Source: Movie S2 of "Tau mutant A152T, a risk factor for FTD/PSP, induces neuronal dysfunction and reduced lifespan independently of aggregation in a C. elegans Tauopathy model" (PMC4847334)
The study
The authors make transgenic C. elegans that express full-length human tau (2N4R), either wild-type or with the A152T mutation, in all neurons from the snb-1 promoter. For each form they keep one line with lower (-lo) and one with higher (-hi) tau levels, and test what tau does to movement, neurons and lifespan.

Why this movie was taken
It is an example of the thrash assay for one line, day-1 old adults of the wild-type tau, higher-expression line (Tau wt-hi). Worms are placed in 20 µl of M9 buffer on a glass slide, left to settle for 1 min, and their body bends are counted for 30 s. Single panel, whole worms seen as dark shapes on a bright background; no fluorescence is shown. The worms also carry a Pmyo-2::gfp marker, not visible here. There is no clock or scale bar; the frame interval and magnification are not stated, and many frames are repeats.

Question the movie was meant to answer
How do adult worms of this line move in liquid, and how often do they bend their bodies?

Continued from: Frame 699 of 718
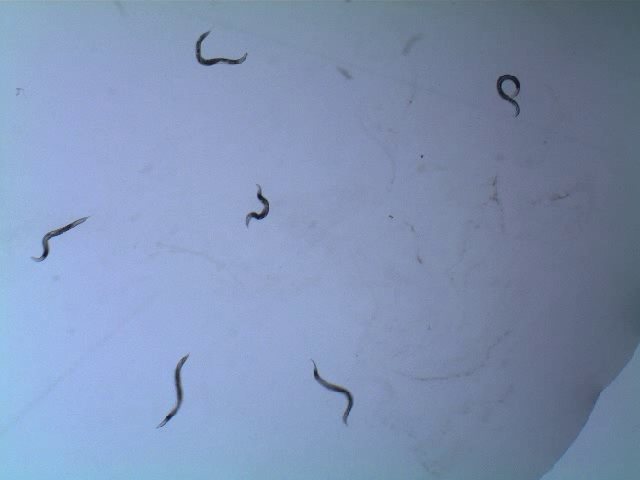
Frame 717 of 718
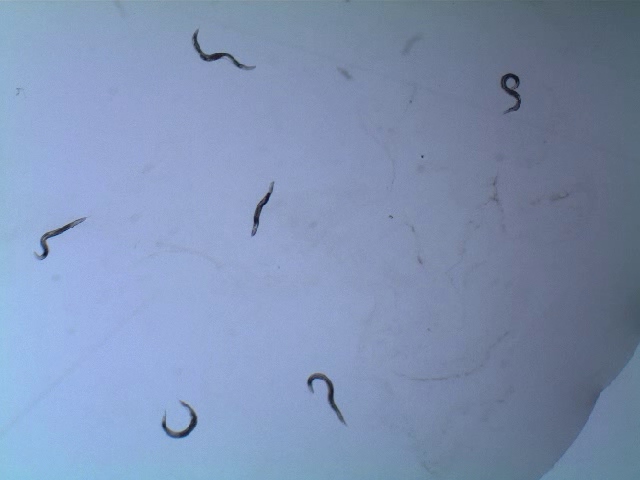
The motor circuits end as they began, able to make every part of a stroke but seldom finishing it. In the left of the two lowest worms, the bend in the lower body spreads and deepens until a shallow S becomes an almost closed ring, so the handover is complete but overshoots. Its neighbour releases its lower bend, passes through a nearly straight posture and hooks its upper end the opposite way, while the old upper bend seems to move toward the other end as a weak curve.

The central worm's long-held midbody bend relaxes to nearly straight, further evidence against fixed contracture, but no clear opposite bend follows. The uppermost worm swings its right end into an opposing bend while the old one persists; the right-hand worm deepens opposing bends without exchanging them. The left worm only re-shapes its lower hook.

The muscles can thus still bend the body deeply, while side switching and propagation are unreliable, probably from faulty neuronal drive, whether cholinergic excitation or GABAergic inhibition. Linking this to tau needs an untransformed control, and a bend rate needs a clock.

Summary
In *C. elegans*, cholinergic motor neurons contract muscle on one side while GABAergic neurons relax the other. Rhythm and stretch feedback make bends alternate and travel along the body. Here, six worms with pan-neuronal wild-type tau could bend strongly to either side but handed activity across unevenly. The left of the two lowest worms alternated best, with new bends starting at one end, probably the head, and displacing the old bend (frames 545–683). The bottom worm also reversed, but wound into spirals that later opened (frames 507–545, 633–659), and once re-coiled apparently on the same side (frames 599–633). The central worm stayed coiled for long stretches yet uncurled and bent the other way by frame 447, and was nearly straight at frame 717. The uppermost worm reversed late, after a failed attempt (frames 269–359). The left worm often flexed only its lower end. Because coils released, fixed muscle contracture is unlikely; unreliable side switching and wave propagation, probably neuronal, fit better.

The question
The movie answers this partly. It shows clearly how these worms move: by irregular, often deep bends, with coiling, one-sided flexing and incomplete strokes, instead of steady C-shaped swimming. Frames 195, 447 and 599 show coils or rings beside more open postures, and frames 599–683 contain the cleanest cycles. Over the clip, the left of the two lowest worms changes the side of its midbody bend about 19–26 times, the bottom and right-hand worms about 9–17 times, and the central, uppermost and left worms about 4–6 times. These counts are approximate, because closed coils cannot be scored. If the clip is the whole 30 s count, which its length suggests but nothing confirms, the best worm makes under one reversal per second; a healthy wild-type worm can exceed four (PMC2729753). In the authors' equally long clip of the lower-expression wild-type line, scored the same way, the typical worm reverses about 30–38 times against about 8 here, although some of those worms also coil. More tau therefore goes with fewer reversals in these examples, but two clips and no untransformed worms cannot prove that tau causes the defect.

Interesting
First, coils persist and then open, over about 20 frames in one case (bottom worm, frames 507–545). A faster opening at frames 697–699 coincides with a joint jump of most worms, so its speed is doubtful. One-sided excitation may end late. Coiling is often linked to abnormal cholinergic signalling (PMC10163325), while losing GABA transmission makes swimming slower and less coordinated (PMC7986531), so either is possible. I am confident that coils release, but not of the cause. Calcium imaging of dorsal and ventral motor neurons and muscle, with optogenetic control of each class, could test this.

Second, the left worm's lower end bends both ways while its upper body stays straight (frames 545–599, 683–699). Local rhythm may survive while coupling along the cord fails. Confidence is moderate, as its head end is unidentified. Body-curvature maps with the pharyngeal GFP marking the head, and local optogenetic stimulation, would help.

Third, worms of one line differ greatly, and individuals change state: the right-hand worm strokes, then holds a ring (frames 399–461). Tau level or circuit state may vary. Six worms are few. Tracking individuals repeatedly, then measuring tau in each, could separate these explanations.

